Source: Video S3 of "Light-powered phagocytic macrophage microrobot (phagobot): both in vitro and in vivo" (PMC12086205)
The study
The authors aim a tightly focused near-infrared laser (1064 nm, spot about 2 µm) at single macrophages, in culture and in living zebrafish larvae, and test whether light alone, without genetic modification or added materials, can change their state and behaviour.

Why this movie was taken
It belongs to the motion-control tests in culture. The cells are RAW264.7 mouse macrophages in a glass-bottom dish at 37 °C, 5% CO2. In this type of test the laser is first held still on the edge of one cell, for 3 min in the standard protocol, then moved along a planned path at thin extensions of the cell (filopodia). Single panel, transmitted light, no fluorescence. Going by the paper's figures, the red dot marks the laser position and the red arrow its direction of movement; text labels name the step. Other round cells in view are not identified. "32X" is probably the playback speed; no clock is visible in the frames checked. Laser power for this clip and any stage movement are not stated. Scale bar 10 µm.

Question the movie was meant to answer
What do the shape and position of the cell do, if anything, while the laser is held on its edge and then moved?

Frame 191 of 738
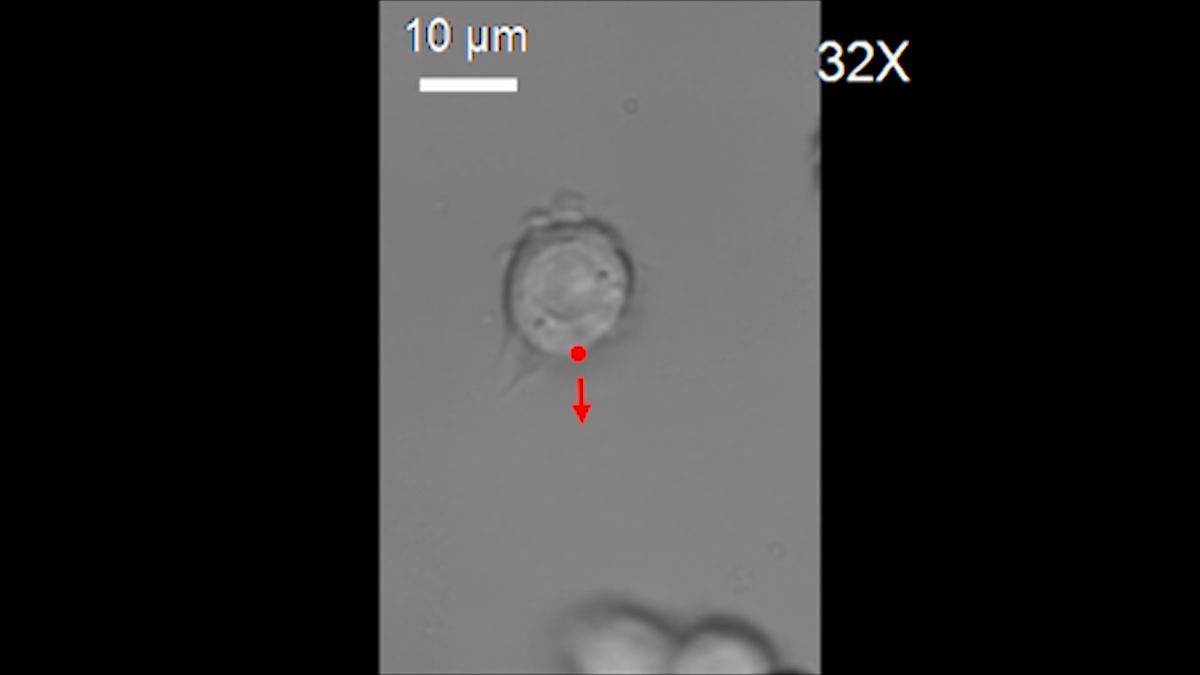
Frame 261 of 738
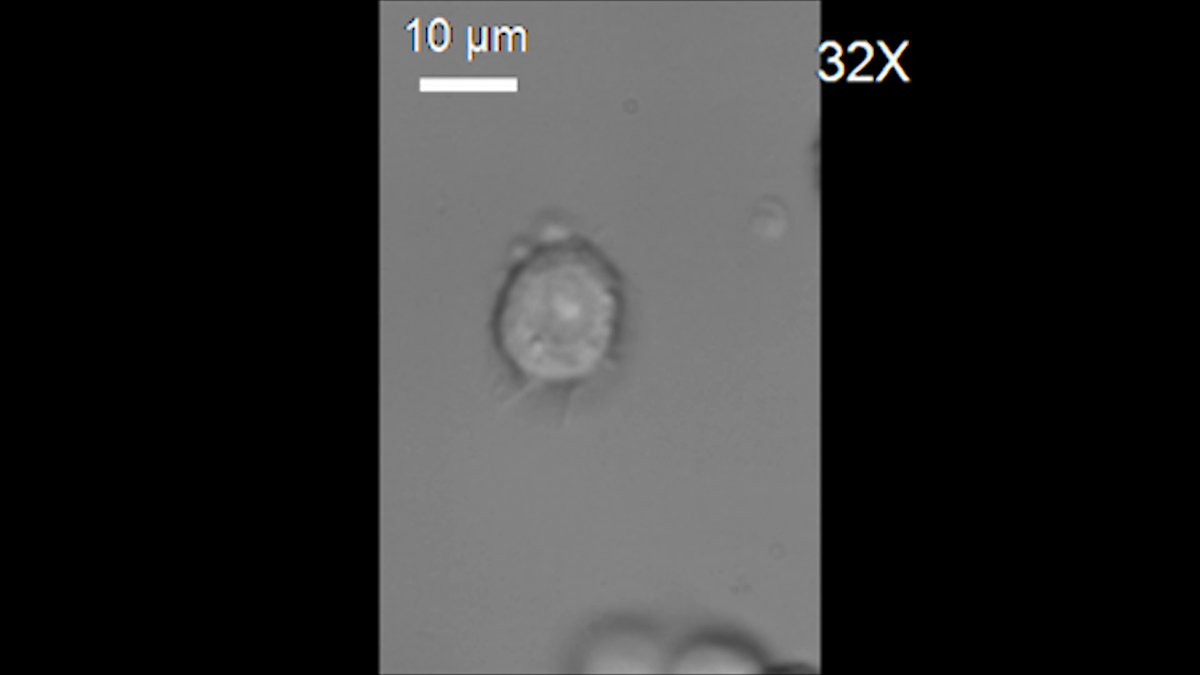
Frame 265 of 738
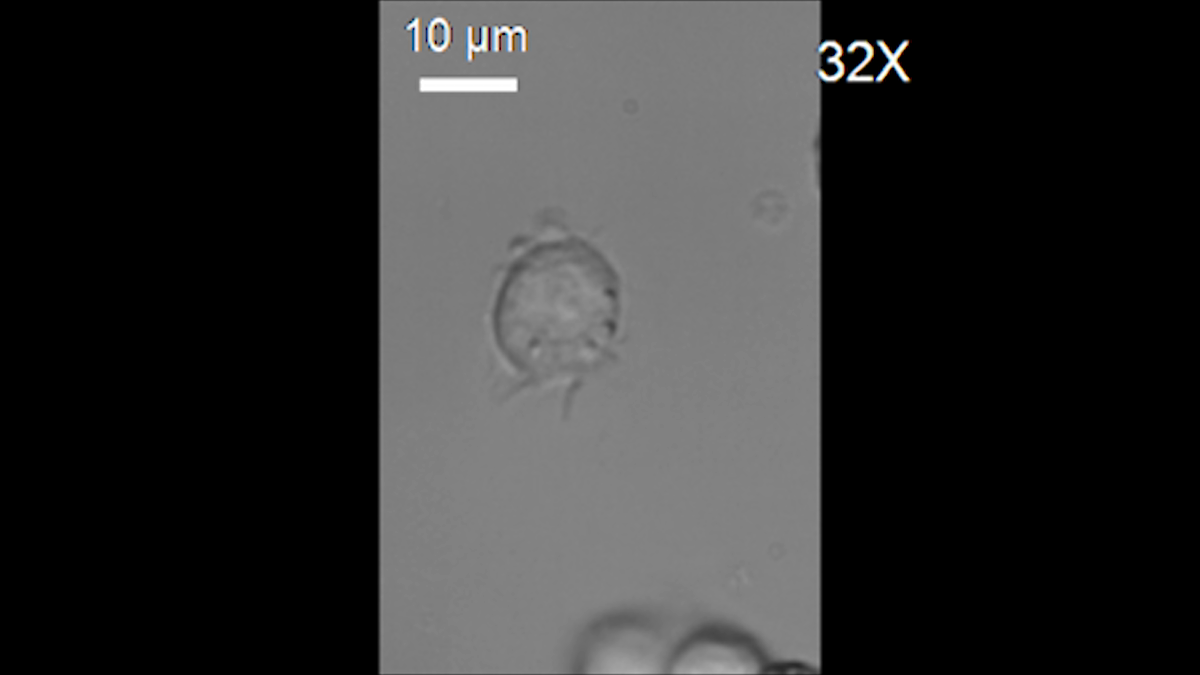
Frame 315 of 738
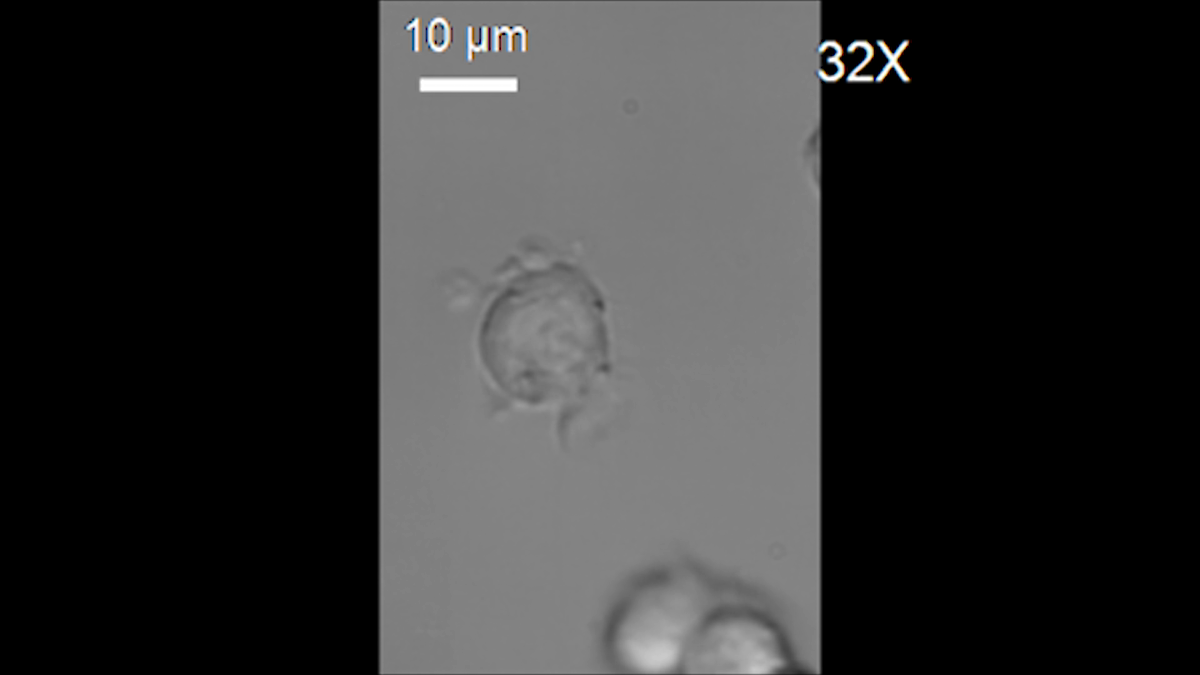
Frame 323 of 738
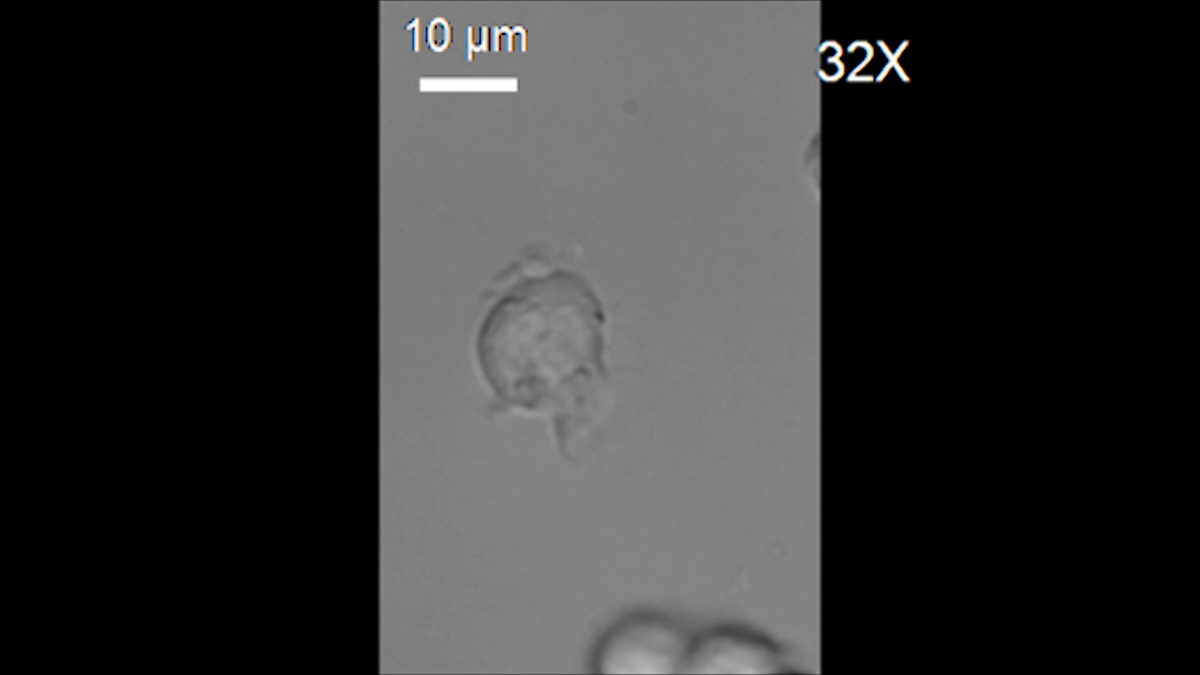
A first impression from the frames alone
The cell reverses and keeps travelling roughly along the second arrow, mostly with no marker shown. Seen: after a short first step, the cell moves about 15 µm in roughly the second arrow's direction while fixed specks on the glass barely move. Only about 3 µm of this falls in marked spells, and the movement continues through repeated front-building and body-advance steps. Inference: a short light input may set a lasting polarity (positive feedback through Rac or PI3K, or a calcium trace) that outlives the stimulus. Spontaneous persistent crawling is the main alternative, because backward slip began before the second marker appeared.

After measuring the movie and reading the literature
Cell travels on, but laser-off is unproven
One laser-treated mouse macrophage really does turn round and crawl about 15 µm, mostly while the movie shows no laser marker, but nothing shows that the laser was off then, and the paper's own figure of this trip draws the laser on the cell in all five of its panels, so this is not evidence for a memory of direction.

What could not be tested comes first. The reader's idea needs the laser to be off in the unmarked frames. No log says so, and the camera gives no readout: background brightness does not change at the labelled laser-off in Video S1, and the only step in S3 is a text label.

What is seen. One macrophage barely moves under the first arrow (0.4 µm), then turns and travels 15.4 µm down the image between frames 191 and 573. About 3.7 µm of that is marked. It builds a front and then pulls up the body. A neighbour at the right edge stays put until it leaves view at about frame 390, which argues against stage drift for the first 9 µm. Specks are weaker evidence because the same ones appear in S2. Focus jumps, possibly skipped time, make speeds unsafe.

What the marker means. Figure 3c shows this cell. All 5 panels carry the laser dot, and by eye they resemble unmarked movie frames. The text describes the beam manipulating filopodia along the path, and the supplement calls continuous light on pseudopodia the actual procedure. Intermittent captions are the likelier reading (0.65), but the match is by eye and the figure's dots may be schematic. In S2 each of the 4 dots is followed by arrow-only frames, which fits either reading.

What speaks each way. The cell follows the arrow in 3 of 4 spells, one of them only 0.4 µm, and in 2 of 4 following gaps; in the fourth spell it backs away while touching a neighbour. The two obedient gaps cover 7-8 µm each, which a memory would predict, but so would continued steering. In S1, where the laser is labelled off, filopodia grow (also Fig 1c) and the body drifts at most 0.8 µm toward the lit side, then partly back: no travel like that in S3, in one cell. Spontaneous crawling (0.2) cannot be separated without sham-lit cells. Rac, PI3K and calcium are untested.

Unexpected link. S3 starts where S2 ends: the same cell, correlation 0.96 within 1 px. The two demonstrations are one cell in sequence. Travel to contact is about 17 µm by the S3 bar, against 38 µm printed; I do not know why.

Literature. The nearest opened paper, PMC9954793, already reports protrusion direction outlasting NIR light in PC12 and 3T3 cells. Only whole-body travel of a macrophage would be new, and it is untested. The movement is real and already shown in the source paper; the darkness is unproven. Low score.

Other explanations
1. Spontaneous or generally light-activated persistent crawling, arrow irrelevant (0.2 as main cause). For: 2 of 4 gaps and 1 of 4 spells run against the arrow (M4 and its gap while touching a neighbour); drift to the left under a right-pointing arrow; same cell wandered in S2. Against: general agreement with arrows 2 and 3; the one unlit neighbour in S2 moved about 1.5 µm against 8.7 µm (S2 bar). Needs sham-lit cells: cannot be run here.
2. Lasting light-set polarity after true light-off (0.1). For: gaps 2 and 3 run within 23° of the preceding arrow for 7-8 µm; filopodia, ROS and mitochondrial potential keep rising after light-off; a precedent exists (PMC9954793); S1 drifts up to 0.8 µm toward the lit side. Against: gaps 1 and 4 do not follow; light-off not established; S1 shows no body travel on the scale of S3. Needs a laser log, many cells with random arrows, and a Rac/PIP3 sensor: none available.
3. Stage drift, refocus or splices as the main source of movement (0.05). Against: neighbour fixed up to frame about 390 and growth between jumps; it can inflate single steps.
4. Attraction to the floating cells late in the movie: untested.

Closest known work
PMC12086205 (source, opened): same trip, explained as guided navigation.
PMC9954793 (opened), nearest other: NIR laser on PC12 and 3T3 edges; direction and advance of protrusions continue with the laser off, the speed gain does not, and the laser does not switch cells between retracting and advancing. Same: NIR guidance and light-off persistence. Differs: documented off-periods, many cells, protrusions and not body travel. Left as new here: only whole-body travel of a macrophage, and that is untested.
Abstract openings only, not opened: PMC8595366 (transient optogenetic input, multi-step reversal in HL60), PMC10553818 (local PI3K input, Rac feedback in HL-60); PMC11793977 (optogenetic macrophage migration); PMC7850500 (spontaneous amoeboid random walk).

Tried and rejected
Texture segmentation: broke on markers, text and touching cells; ring fit kept.
Specks as proof of no drift: weakened, same specks in S2.
First blind S3-S2 matching (scale 1.14, score 0.32): rejected; two-speck alignment (1.28, 0.5°) put the cell within 1 px at S2 frame 619, correlation 0.96, falling to 0.23 at frame 561.
Background brightness as a laser readout: no signal in S1 at labelled off; the 2.8-level step in S3 at frame 149 is the text label.
My earlier statement that S1's body did not move toward the lit side is corrected: up to 0.8 µm by registration, though the ring fit gave 0.4 µm away; either is far below S3's travel.
Real-time speed: not used; the figure times do not space evenly along the movie.
Numerical figure-to-movie matching: not possible, figure not in the sandbox.

